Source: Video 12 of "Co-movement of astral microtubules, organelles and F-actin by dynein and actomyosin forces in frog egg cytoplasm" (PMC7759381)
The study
The authors use cell-free interphase cytoplasm from Xenopus laevis eggs, in thin chambers (about 20 µm deep) between passivated coverslips, to study how microtubule asters, organelles, F-actin and the motor dynein interact mechanically. Asters grow from artificial microtubule organizing centers (MTOCs), which are beads carrying an activating anti-Aurora kinase A antibody.

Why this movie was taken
It follows artificial cargo beads (2.8 µm) around single, isolated asters. Left panel: control extract, F-actin intact. Right panel: CytoD, F-actin fragmented with Cytochalasin D. Cyan: microtubules (labelled tubulin). Red: beads coated with an antibody against HOOK2, an adapter that binds dynein-dynactin. Green: negative control beads coated with random rabbit IgG. Many beads look white or pink in the overlay; the caption does not explain this, but they are probably anti-HOOK2 beads. The MTOC is at the aster center. The printed clock runs from 3.0 to 10.9 min, counted from warming of the extract and the start of aster growth. Scale bar 50 µm.

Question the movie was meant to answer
How do the two kinds of bead behave over time in relation to the aster, and does fragmenting F-actin make any difference?

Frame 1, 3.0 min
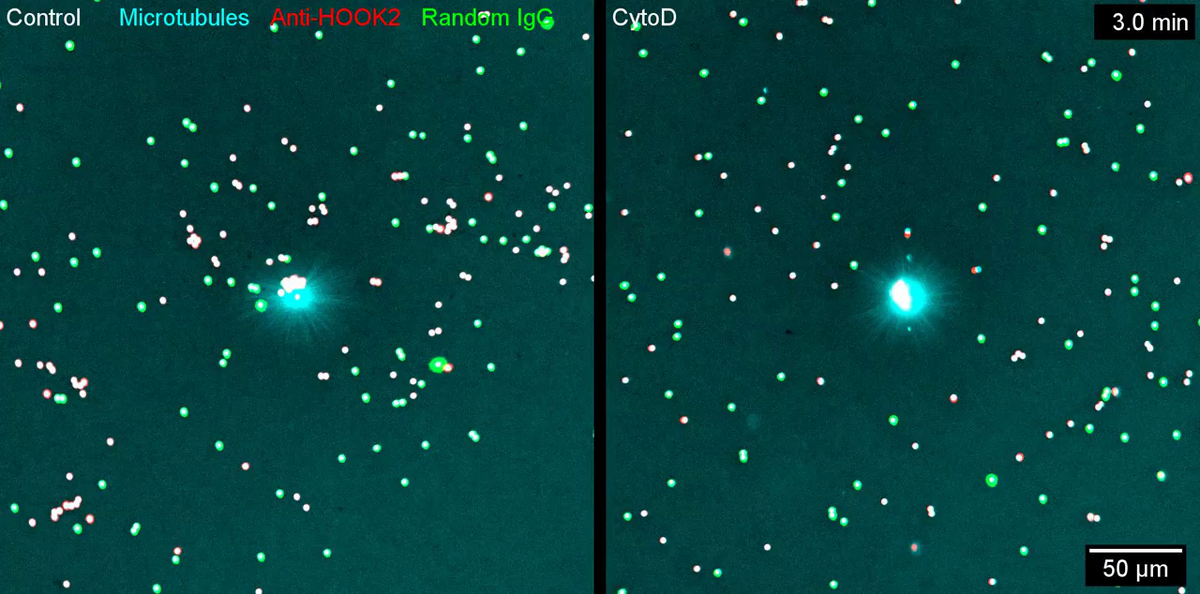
Each aster here is a radial array of microtubules growing from an MTOC in egg cytoplasm, with minus ends generally pointing inward and plus ends outward. In large egg-extract asters, other work finds that the microtubules are mostly short and nucleated throughout the aster (PMC5207775), so a visible ray is probably an overlapping track rather than one filament. Dynein walks toward minus ends, so a cargo that recruits it should be hauled inward. Anti-HOOK2 beads are meant to do this by capturing HOOK2 with its dynein-dynactin, whereas random-IgG beads lack that deliberate link and report passive movement of the surrounding cytoplasm. In intact extract, F-actin forms a gel that could hold beads back or couple them mechanically to the microtubules and organelles; fragmenting it with Cytochalasin D tests those roles.

At 3.0 min both asters are young, their visible rays reaching only roughly 25–30 µm over a diffuse tubulin background that is probably mostly unpolymerized subunits. Most beads of both kinds lie beyond these rays, where microtubule-based pulling should not yet reach them. In control, a clump of anti-HOOK2 beads already sits about 8–10 µm to one side of the small MTOC spot where the rays converge. In CytoD the bright center is saturated, so MTOC and any early cargo cannot be told apart. Near the CytoD aster, two beads have channel images displaced roughly along the aster radius, hinting at rapid movement between exposures, though one frame cannot establish its direction.

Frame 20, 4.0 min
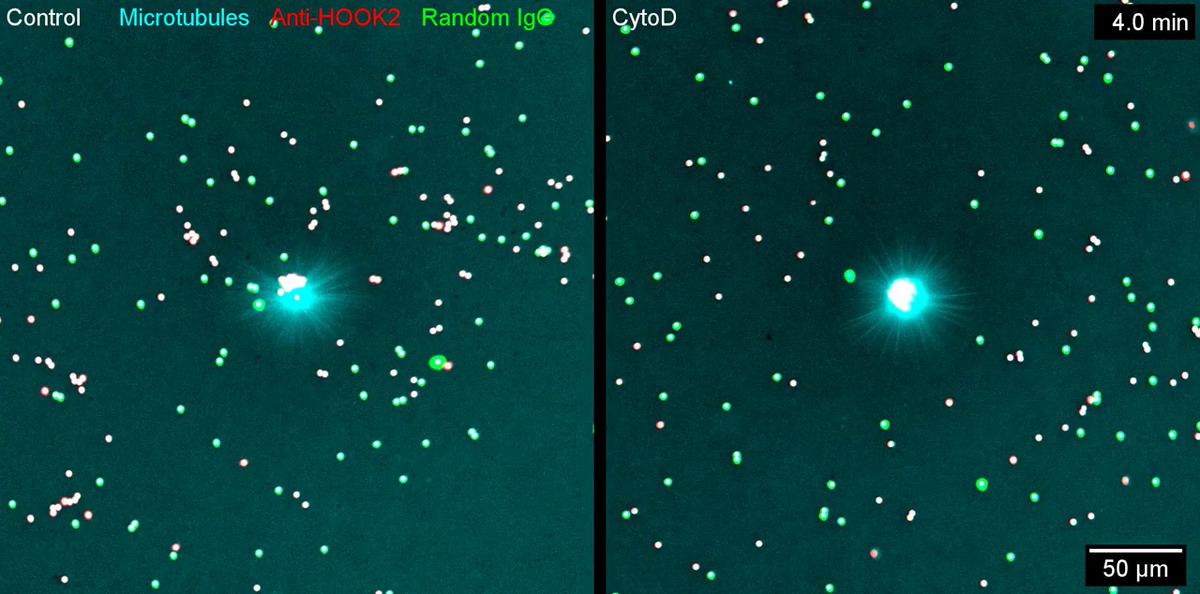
In the CytoD extract, dynein is probably hauling anti-HOOK2 beads rapidly along microtubules. The two beads with displaced channel images, plus a third on the opposite side, start about 30–40 µm from the center and converge on it from different directions, joining the central cluster by about 3.6 min. One covers close to 20 µm in 20 s, roughly 1 µm/s, which fits processive dynein and confirms that the earlier displacement was inward motion. A random-IgG bead at a comparable distance keeps nearly the same radius, arguing against a bulk inward flow carrying both bead types.

Around the control aster, most beads barely move, but two anti-HOOK2 beads about 23 µm from the MTOC move in and join the clump beside it by about 3.6 min, at roughly 0.2–0.4 µm/s. One of them starts in contact with a random-IgG bead and leaves it behind, so cargo selection already works in intact extract. Both asters have lengthened modestly, with rays now reaching about 35 µm, and most control anti-HOOK2 beads still lie beyond them. Their stillness may therefore reflect lack of microtubule contact rather than restraint by F-actin; this minute cannot separate the two.

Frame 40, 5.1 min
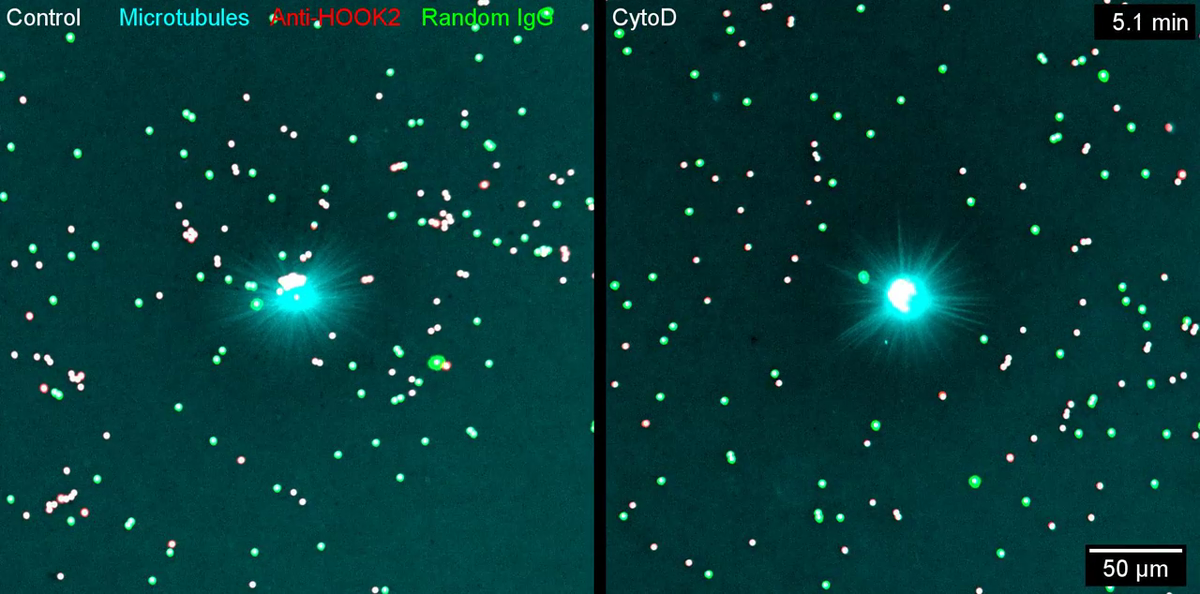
In the control aster, growing microtubules are now apparently reaching cargo and dynein is pulling it in, so intact F-actin does not block transport outright. Rays extend to about 40 µm. Two anti-HOOK2 beads that sat about 40 µm out appear about 20 µm from the center by 5.1 min, and a pair on another side of the aster creeps inward by about 4 µm. Random-IgG beads already within the rays barely move, so the cytoplasm is not carrying everything inward. This supports the earlier suspicion that many anti-HOOK2 beads were waiting for microtubule contact.

No new anti-HOOK2 bead clearly joins the CytoD center, probably because nearby ones have been cleared and the rest lie at or beyond the ray tips. The random-IgG bead that earlier held its radius now steps inward about 7 µm between 4.7 and 4.9 min, then pauses, perhaps through a chance attachment. Distant beads of both kinds drift together by several micrometers while the MTOC stays put, more than in control. Cytoplasm without an actin gel may flow more easily, but chamber flow could also explain this.

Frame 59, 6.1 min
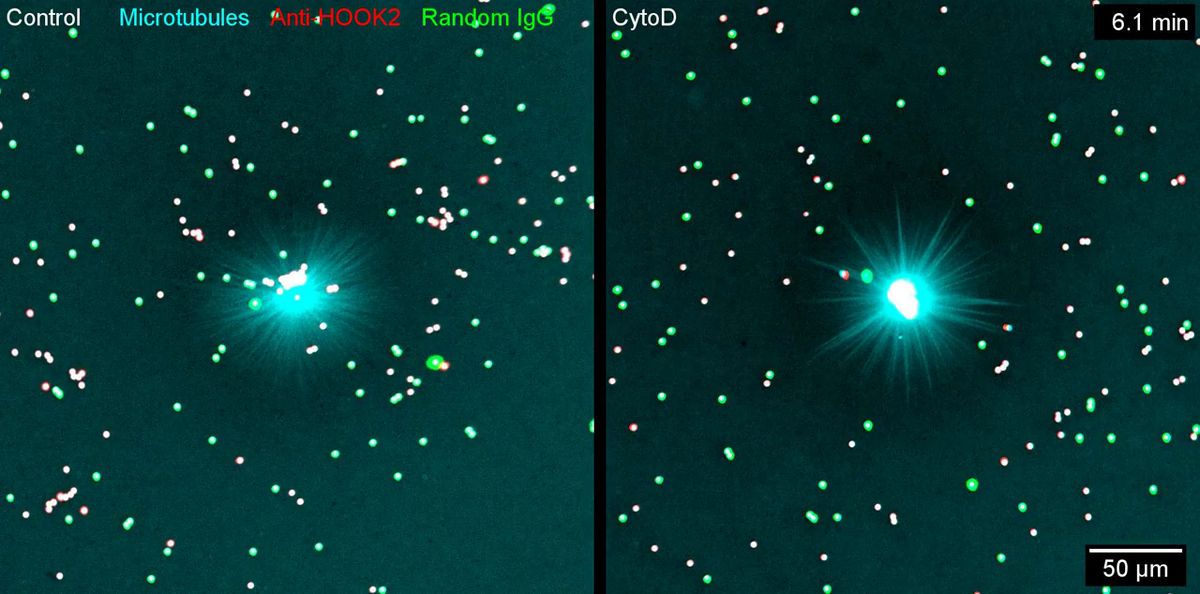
Dynein now seems to haul anti-HOOK2 beads inward in both extracts, roughly twice as fast without intact F-actin. In CytoD, a bead about 55 µm out runs nearly straight to the central cluster within about 50 s, near 1 µm/s. A second, on another side, covers over 20 µm at similar speed, and a third starts inward near 6.0 min. All three start beyond the visible rays, so sparse, dim microtubules probably reach farther than the rays suggest.

In control, one pair of beads runs from about 47 to 18 µm from the center, near 0.6 µm/s at its fastest, passing random-IgG beads that stay put. A second pair moves from about 40 to 16 µm at roughly 0.4 µm/s, while others creep only 7–8 µm. Two beads that had reached about 22 µm join the clump beside the MTOC. Intact actin therefore permits real runs, but probably resists the same motors; pairing and variable motor number could also affect these speeds.

Random-IgG beads within or near both asters mostly hold their radius, even as the CytoD runners converge, so transport remains cargo-specific. Both asters' rays now reach about 50 µm, bringing more cargo within range.

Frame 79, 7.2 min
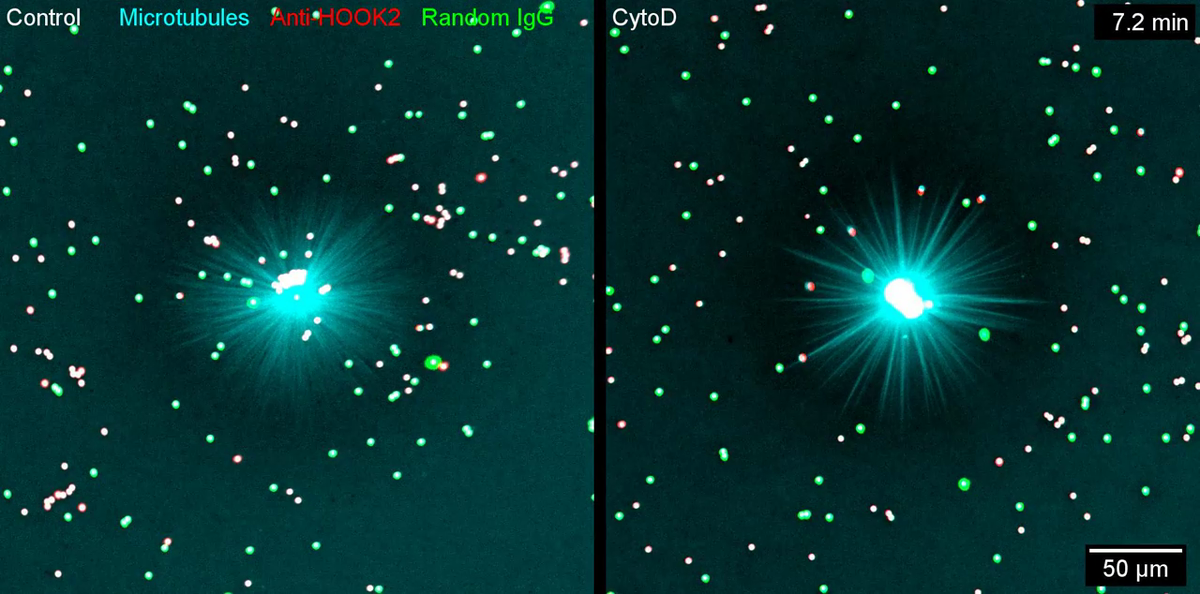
Dynein transport in the CytoD extract now spreads outward as the aster grows. A bead triplet starting about 64 µm out runs to the central cluster by about 7.0 min, near 1 µm/s, so grouping need not slow cargo; this weakens pairing as the reason for slow control beads. Another anti-HOOK2 bead completes its run, and five more are heading inward from different sides, having started roughly 60–85 µm out, near or beyond the visible ray tips.

Runners pass close to random-IgG beads that stay behind, arguing against local flow as the driver. One such bead shifts about 5–8 µm as its anti-HOOK2 neighbour departs, then stops, perhaps after a brief drag or adhesion.

Control microtubules extend similarly far, about 70 µm, yet most anti-HOOK2 beads that move advance only about 4–25 µm in the minute, at most about 0.4 µm/s on average, with short bursts near 0.5. The two pairs that ran in earlier have now slowed almost to a halt about 10–15 µm from the MTOC, so control cargo both moves more slowly and stalls short of the center. Microtubule reach cannot explain these differences; resistance from intact F-actin probably does.

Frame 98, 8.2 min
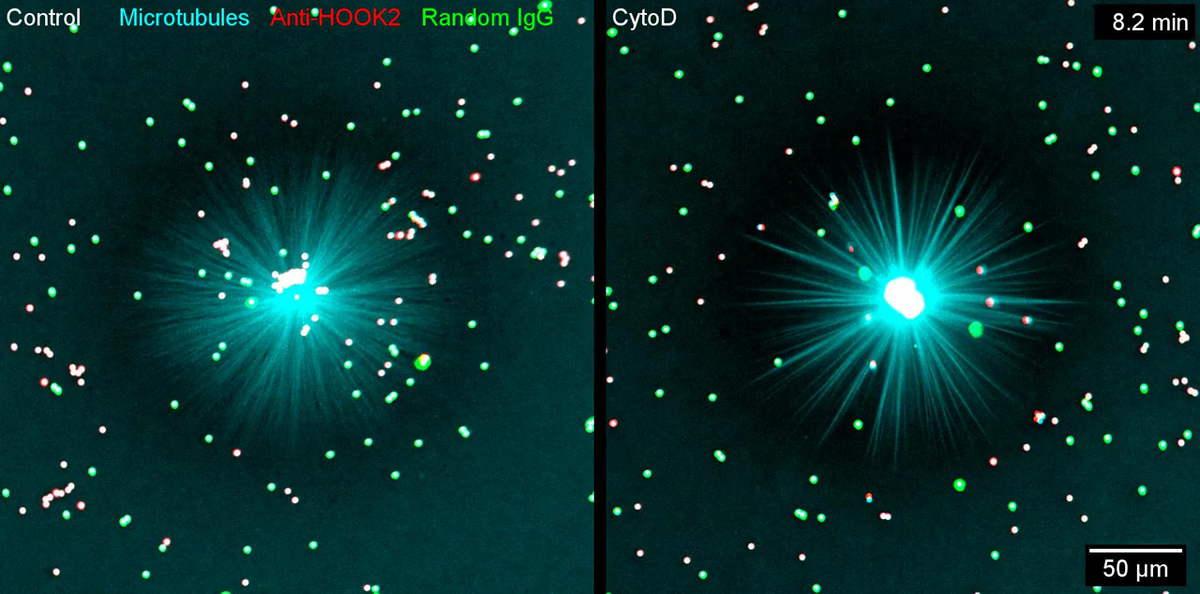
Without intact F-actin, dynein now clears anti-HOOK2 beads from an ever wider zone. Four of the five CytoD runners have merged with the central cluster and the fifth is almost there. At least six more have set off from different sides as rays lengthen to roughly 90 µm. Three on one side wait at about 85–90 µm, then run at close to 1 µm/s, and others begin moving about 100 µm or more out. This staggered departure suggests that microtubule arrival triggers each run.

Most random-IgG beads stay behind, and one runner passes right by one. However, an anti-HOOK2 pair meets another, which then shifts inward about 7 µm with them, probably by pushing or sticking.

The control aster, with nearly the same reach, recruits cargo in the same way: some twenty anti-HOOK2 beads that had rested about 60–95 µm out set off between about 6.8 and 8.2 min. Capture at the growing edge therefore works with F-actin intact, and it is the run itself that is slow, typically about 15 µm and at most about 26 µm in the minute (0.4 µm/s), with bursts of 0.5–0.6 µm/s. A large random-IgG particle also moves about 5 µm with a neighbouring anti-HOOK2 bead. The speed gap persists as reach grows, supporting actin resistance during transport.

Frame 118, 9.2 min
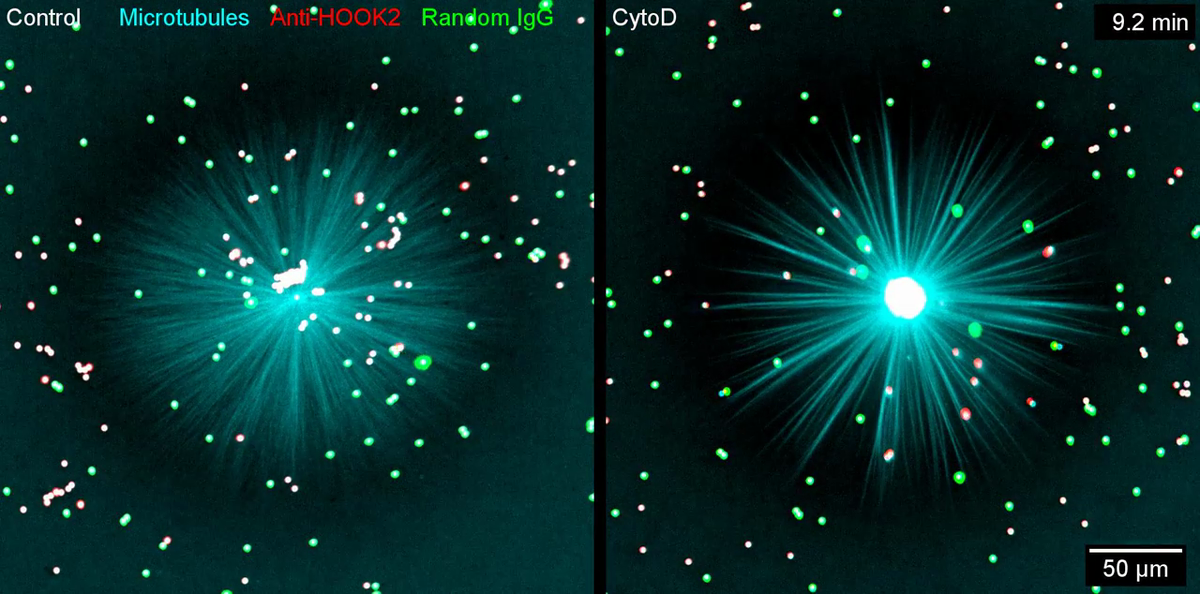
Dynein now recruits cargo from nearly the whole reach of the CytoD aster, roughly 110 µm. On one side, neighbouring anti-HOOK2 beads leave one after another rather than together. The leader covers about 55 µm by 9.2 min, near 1 µm/s, while others wait until about 8.5–8.9 min. This again suggests each run begins when a microtubule is captured. Earlier runners have joined the central cluster, now rounder and probably packed by continued inward pulling.

Most random-IgG beads remain behind, with a few making inward steps of about 4–9 µm. The mixed group noted earlier travels about 30 µm, at roughly 0.5 µm/s, so its random-IgG particle is probably stuck to dynein-bearing beads and towed.

Control microtubules span a similar radius, but most moving anti-HOOK2 beads advance only about 8–23 µm, at most about 0.4 µm/s over the minute. They move best soon after departure near the aster edge and lose speed farther in, while those already within about 15–20 µm of the MTOC hardly move. The brake thus seems to strengthen toward the aster interior, as it would if the actin gel or other cytoplasm there were denser, though lost motors or crowding by earlier beads could contribute. One bead pulls away from the large random-IgG particle, which stays put, so their earlier shared movement was a temporary contact.

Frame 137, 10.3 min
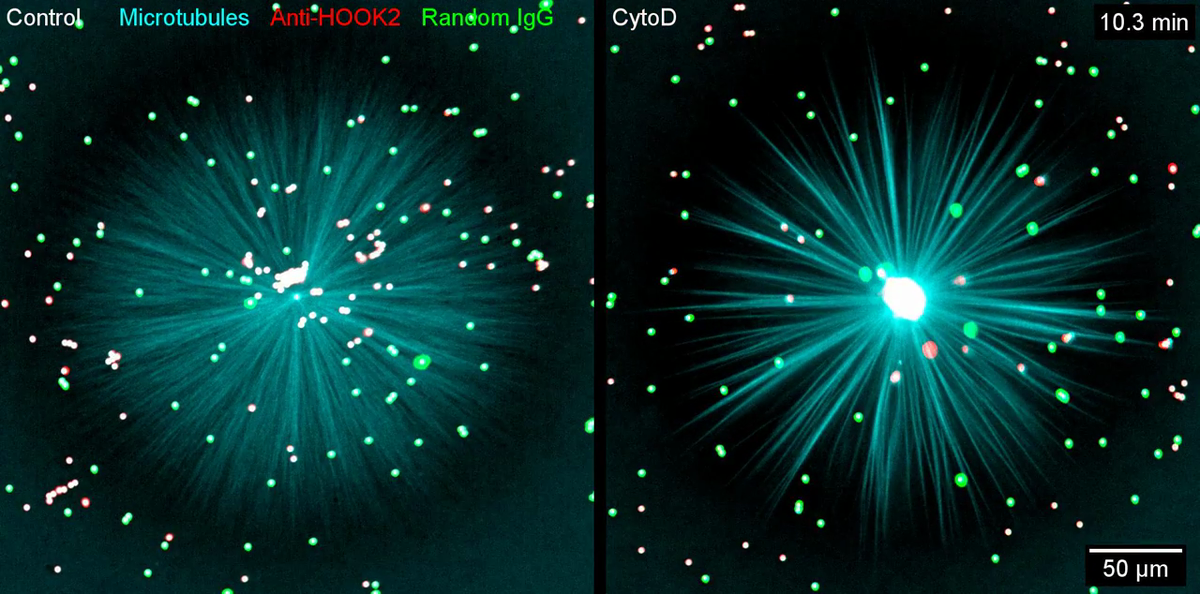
Dynein keeps drawing anti-HOOK2 beads inward as both asters grow to roughly 130 µm. In CytoD, three nearby runners join the central cluster by about 10.1 min. A pair about 125 µm out advances 50–60 µm, near 0.9 µm/s, while others manage 0.6–0.75 µm/s. Speed therefore varies even without intact F-actin, perhaps with the number of engaged motors.

Some random-IgG beads now move too. One small group starts inward with an anti-HOOK2 bead near 9.6 min, moves about 15 µm, then stops while that bead runs on, which looks like brief towing and release. A large random-IgG particle advances about 19 µm beside an anti-HOOK2 bead, nearly reaching the cluster. A second group moves 15–20 µm, and a single bead about 10 µm, without an anti-HOOK2 partner. Both go as the aster edge reaches them and then stop, so they may be swept by organelles that the edge pulls inward, or bind motors nonspecifically. Other random-IgG beads within the same rays stay put, arguing against bulk inflow.

In control, a second wave of anti-HOOK2 beads that had rested about 110–150 µm out sets off from about 9.1 min, again as the edge arrives, but at only about 0.3 µm/s. Control beads typically advance about 12 µm in the minute and at most about 24 µm, those deep in the aster least, so the F-actin brake persists.

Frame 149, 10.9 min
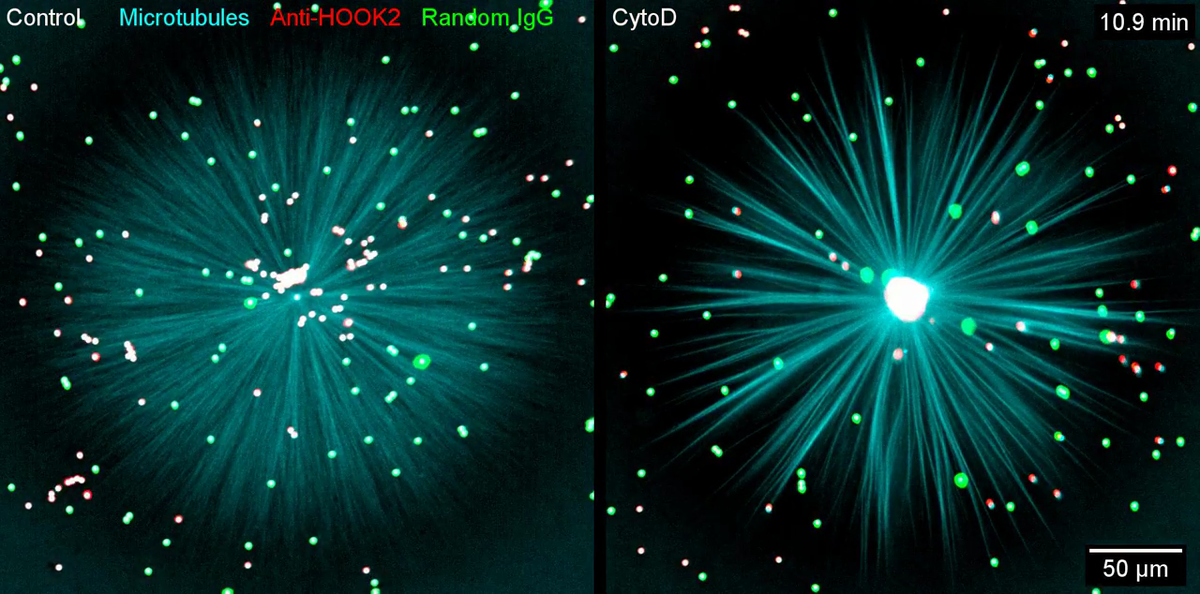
Dynein recruits cargo at a still wider radius, and the contrast between extracts holds to the end. In CytoD, several anti-HOOK2 beads about 140–155 µm out sit nearly still until about 10.3–10.6 min, then run inward one after another at about 0.8–1 µm/s, again as expected if microtubule capture triggers each run. Others on different sides cover 25–31 µm, and a large out-of-focus anti-HOOK2 particle joins the central cluster. One bead near the center manages only about 0.3 µm/s, so transport is not uniformly fast.

One runner passes a random-IgG bead without moving it, whereas a pair reaches another and shifts it about 5 µm inward, fitting occasional pushing or sticking. At the aster edge, a random-IgG doublet with no anti-HOOK2 bead touching it also moves inward about 12 µm, then halts, another edge-linked step. Most random-IgG beads stay put in both extracts, and no comparable solitary step appears in control.

Control anti-HOOK2 beads mostly advance about 5–18 µm, at most about 0.5 µm/s. About 29 are strewn 15–60 µm from the MTOC, against about 5 in CytoD, where cargo goes on to the center. Intact F-actin thus probably restrains dynein cargo, most of all inside the aster. Its loss also leaves coarser, more separate microtubule rays, however, so altered tracks could contribute to the faster transport.

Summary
Each MTOC grows a radial microtubule array that acts as a track system. Dynein, presumably captured through HOOK2, hauls beads toward minus ends near the center. Both asters lengthened alike, from about 25–30 µm at 3.0 min to roughly 90 µm at 8.2 min and 145 µm at 10.9 min, bringing ever more distant cargo within reach. The late growth, about 21 µm/min, matches egg-extract asters elsewhere (about 20 µm/min, PMC5207775).

With F-actin fragmented, a few nearby anti-HOOK2 beads converged at 3.0–3.6 min. From about 5 min, beads farther out set off one after another from all sides, mostly at 0.6–1 µm/s, and merged into a compact central cluster. Late starters about 140–155 µm out began near 10.3–10.6 min.

With F-actin intact, anti-HOOK2 beads set off in the same outward-moving wave, but ran at about 0.3 µm/s, with brief bursts of 0.5–0.7. They slowed farther inside the aster and stalled about 10–20 µm from the MTOC or in a clump beside it. Most random-IgG beads stayed behind in both extracts while microtubules grew past them, so transport was selective rather than bulk inflow.

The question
Anti-HOOK2 beads move toward the aster center, whereas random-IgG beads largely hold their positions, apart from towing and, in CytoD, short inward steps. Fragmenting F-actin does not change when runs start relative to aster growth. It speeds them about two- to threefold near the edge and about fourfold 30–60 µm from the center, and lets cargo reach the center. The movie answers these behavioral questions clearly for this pair of asters. The frames at 7.2 and 9.2 min show CytoD runners converging past stationary random-IgG beads; 10.9 min shows the different outcomes at similar aster radius, with about 29 anti-HOOK2 beads strewn 15–60 µm from the control MTOC against about 5 in CytoD. Mechanism is answered only partly: resistance from actin is likely, but altered tracks or motor engagement could contribute. Speed alone does not decide it, since both paces lie within dynein's range: about 0.5 µm/s for purified dynein-dynactin-Hook2 (PMC8730729) and 1.2 µm/s in human cells (PMC13016606). Dynein itself is not inhibited here, and one aster per condition gives no measure of variability.

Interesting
1. Beads depart when the growing aster edge arrives, in both extracts. In CytoD several random-IgG beads without anti-HOOK2 partners also step inward 10–17 µm at the edge, then stop. Capture of a microtubule may limit the start. The random-IgG steps may reflect sweeping by organelles, whose burst of movement at the aster edge is the subject of another movie in this study, or nonspecific motor binding. I am confident of the timing, less of its cause; imaging plus ends and ER beside beads would test it.

2. Control cargo slows as it moves inward and stalls short of the MTOC. Another movie of this study shows F-actin concentrated around the MTOC, so a denser gel there could be the brake; crowding by earlier beads is an alternative. Cutting F-actin locally would separate them.

3. Microtubules form coarser, separated rays in CytoD, but a finer, more even array in control, from about 7 min on. F-actin may keep microtubules from bundling. In this study's movie with dynein also inhibited, coarse rays still appear in CytoD, which favors actin loss over dynein force. The difference is clear in this pair, the explanation tentative; repeated asters and a second actin drug would help.

4. Diffuse tubulin signal is darkest just beyond the rays, and that dark zone moves outward with the aster edge. Polymerization may deplete local subunits faster than diffusion replaces them. The whole field also darkens, strongly by the end, so bleaching, global depletion or display scaling probably add to it; an inert fluorescent tracer and calibrated intensities would separate these.

